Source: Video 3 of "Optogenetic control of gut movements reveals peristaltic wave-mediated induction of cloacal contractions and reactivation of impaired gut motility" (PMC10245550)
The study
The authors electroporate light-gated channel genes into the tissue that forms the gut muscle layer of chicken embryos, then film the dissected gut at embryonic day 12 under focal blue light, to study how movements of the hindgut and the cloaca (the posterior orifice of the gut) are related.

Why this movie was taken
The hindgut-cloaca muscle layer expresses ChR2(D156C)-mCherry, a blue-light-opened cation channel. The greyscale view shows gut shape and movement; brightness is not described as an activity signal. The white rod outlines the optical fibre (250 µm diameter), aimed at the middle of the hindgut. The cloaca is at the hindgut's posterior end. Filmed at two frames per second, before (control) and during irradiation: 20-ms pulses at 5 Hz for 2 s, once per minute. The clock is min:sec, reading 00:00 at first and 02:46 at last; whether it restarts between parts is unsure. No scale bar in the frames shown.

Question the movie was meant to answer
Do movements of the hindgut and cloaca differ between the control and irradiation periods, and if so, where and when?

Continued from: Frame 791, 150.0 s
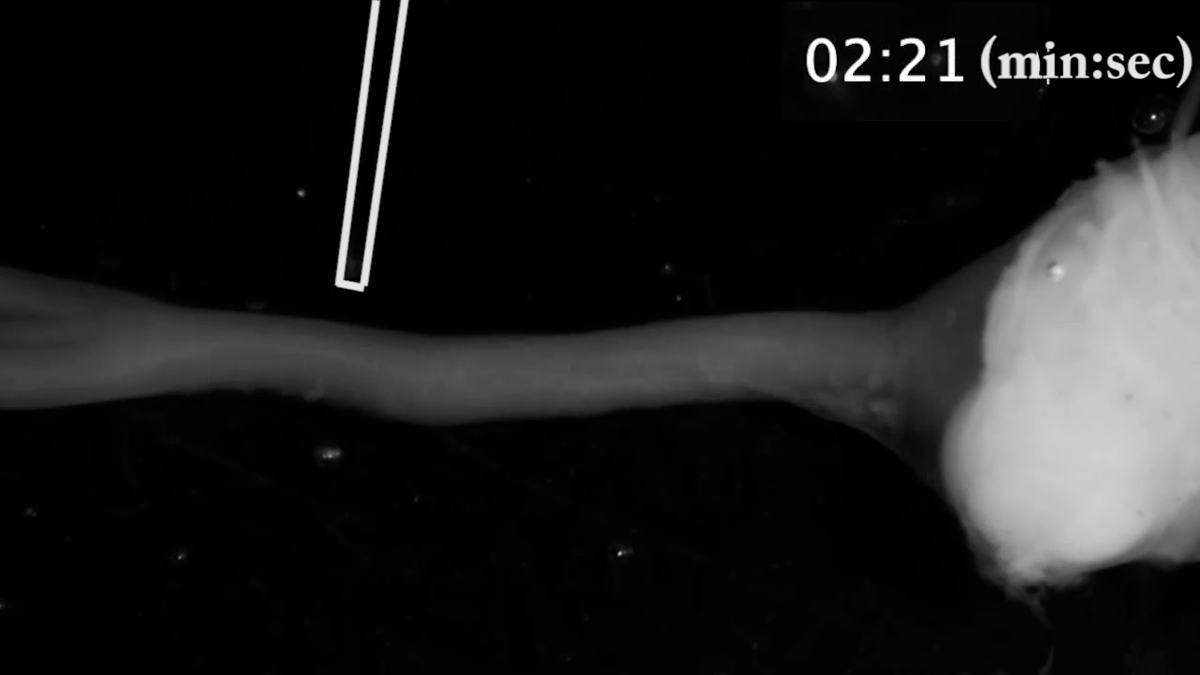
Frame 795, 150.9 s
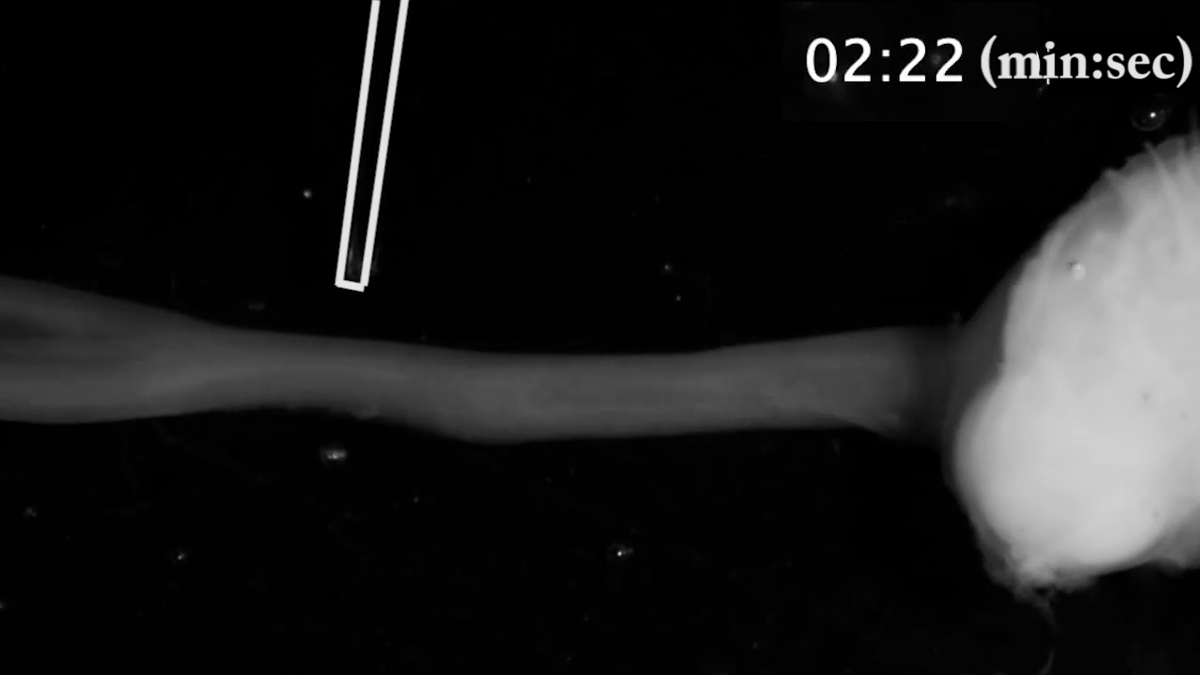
The third evoked wave now triggers the abrupt phase at the hindgut-cloaca junction, about 12 s after light onset, so all three light trains have ended in the same cloacal event. By 02:22 the junction is drawn posteriorly, the flank away from the fibre loses most of its broad flare, the cone shortens, and a dark transverse band appears. Narrowing from both sides fits circular muscle closing a ring as excitation arrives, though infolding could still produce the band.

The visible hindgut slides toward the cloaca, from roughly 0.3 mm far upstream to 0.5 mm or more in its distal half if the fibre outline is to scale, without clear further thinning. Lengthening by circular contraction therefore explains little of the movement, and the larger distal motion fits a tube pulled from its cloacal end, as in other day 12 guts (PMC8874353), better than a push from beyond the field. The posterior tissue moves the same way by less than half as much, mostly on its fibre-facing side, so the contracting muscle is probably anchored behind it, or some push remains.

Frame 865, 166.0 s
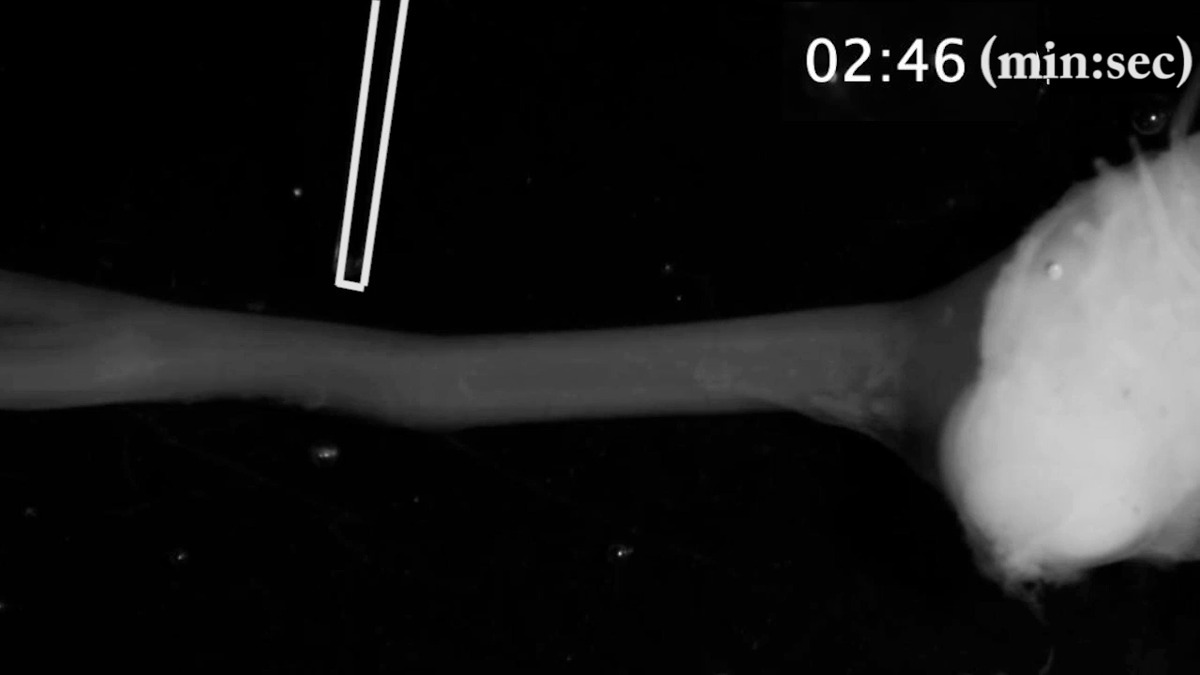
The hindgut-cloaca junction draws in most at about 02:25 and stays closed until 02:26, then reopens as its muscle relaxes. By then the wall beside the fibre has slid roughly 0.5 to 0.7 mm toward the cloaca (fibre outline as scale). By 02:30 the flare is returning, and by 02:34 it is wide, with the dark band largely gone. The hindgut slides back upstream, mostly between 02:26 and 02:30. The tube fills out by about a tenth as circular muscle releases tension, and the upstream step softens. The posterior tissue eases back more slowly through 02:46, probably by elastic recoil.

No new constriction starts, so the third train also yields one wave, then quiet. Across the movie, the control wave came from upstream, whereas three lit-site waves followed light by about one to three seconds, with abrupt cloacal movement roughly 10 to 12 s after light. Light therefore probably sets the wave's origin and timing, and the cloaca follows its arrival, as it also did in the control. Active cloacal contraction is the likeliest cause of the closure: the gut is dragged most at its cloacal end, and in the companion film an isolated cloaca contracts by itself when lit. In this gut the cloacal muscle itself was not recorded.

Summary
At embryonic day 12, the hindgut's muscle layer rests, fires a single travelling contraction, then recovers. In the control period, a wave came from upstream of the fibre (clock 00:17 to 00:26). As it arrived, the cloacal end closed (from 00:27, tightest 00:29 to 00:35), dragging the hindgut posteriorly, and no second wave followed before the control ended at about 01:08. After the clock restarted, light reached the gut wall at 00:10, 01:10 and 02:10. Each time the wall near the fibre bent and thinned about 1.3, 2.0 and 2.7 s later, probably because cations entering through ChR2(D156C) depolarised muscle and calcium entry shortened it. Contraction then spread both ways after the pulses ended, presumably through coupled muscle and perhaps interstitial cells of Cajal. The front reached the junction after 9 to 11 s, at very roughly half a millimetre per second, much like the control wave. There the cloacal cone closed abruptly at about 00:20, 01:21 and 02:22, stayed drawn in for several seconds, and reopened. The gut was back near its resting form at 00:52, 01:53 and 02:46.

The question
Largely answered for this gut. Hindgut movement differs in origin and timing: one wave arrived from upstream in the control, whereas three waves began at the fibre just after light (00:11, 01:12, 02:12) and spread both ways. The cloaca closed once in each case, only when a hindgut wave arrived: once in about 68 s of control (00:27) and three times in about 166 s of irradiation, 10 to 12 s after each train. Its rate is thus similar, but its timing is set by the light. The form of the event is also similar, though the control closure reopened more slowly (half reopened after about 16 s, against 6 to 7 s). The cloaca did not contract on its own between waves. A companion gut with mCherry alone shows no contraction starting at the lit site, which supports the channel as the cause. One gut and one control wave leave natural frequency and the closure-time difference unsettled.

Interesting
First, the cloacal event is abrupt: the wall beside the fibre slides about 0.5 to 0.8 mm toward the cloaca in all four events (fibre outline as scale), and the far upstream wall slides less. This fits a pull from contracting cloacal muscle; other day 12 guts show the same jerk, which is lost when the cloaca is separated (PMC8874353), and an isolated cloaca in the companion film contracts when lit. The slide is certain, the pull likely. Imaging calcium in cloacal muscle here would confirm it.

Second, each train yields one wave, though D156C stays open unusually long (PMC8909857), and the response starts slightly later with each train. Inactivated channels or a refractory network may explain both. The single response is clear, the delay rests on three trials and 0.7-s frames, and the mechanism is a guess. Varying the interval between trains would measure refractoriness; voltage imaging would show any lasting depolarisation.

Third, evoked waves travel both ways, but in all three trials the upstream front thins the wall by less than a tenth and fades about 1.5 mm from the fibre, while the cloacal front thins it by nearly a fifth and reaches the junction. Natural day 12 hindgut waves also run mostly toward the cloaca (PMC8874353), so conduction may favour that direction; the asymmetry is clear, the cause is not. Moving the fibre along a longer gut and blocking gap junctions or nerves would test this.

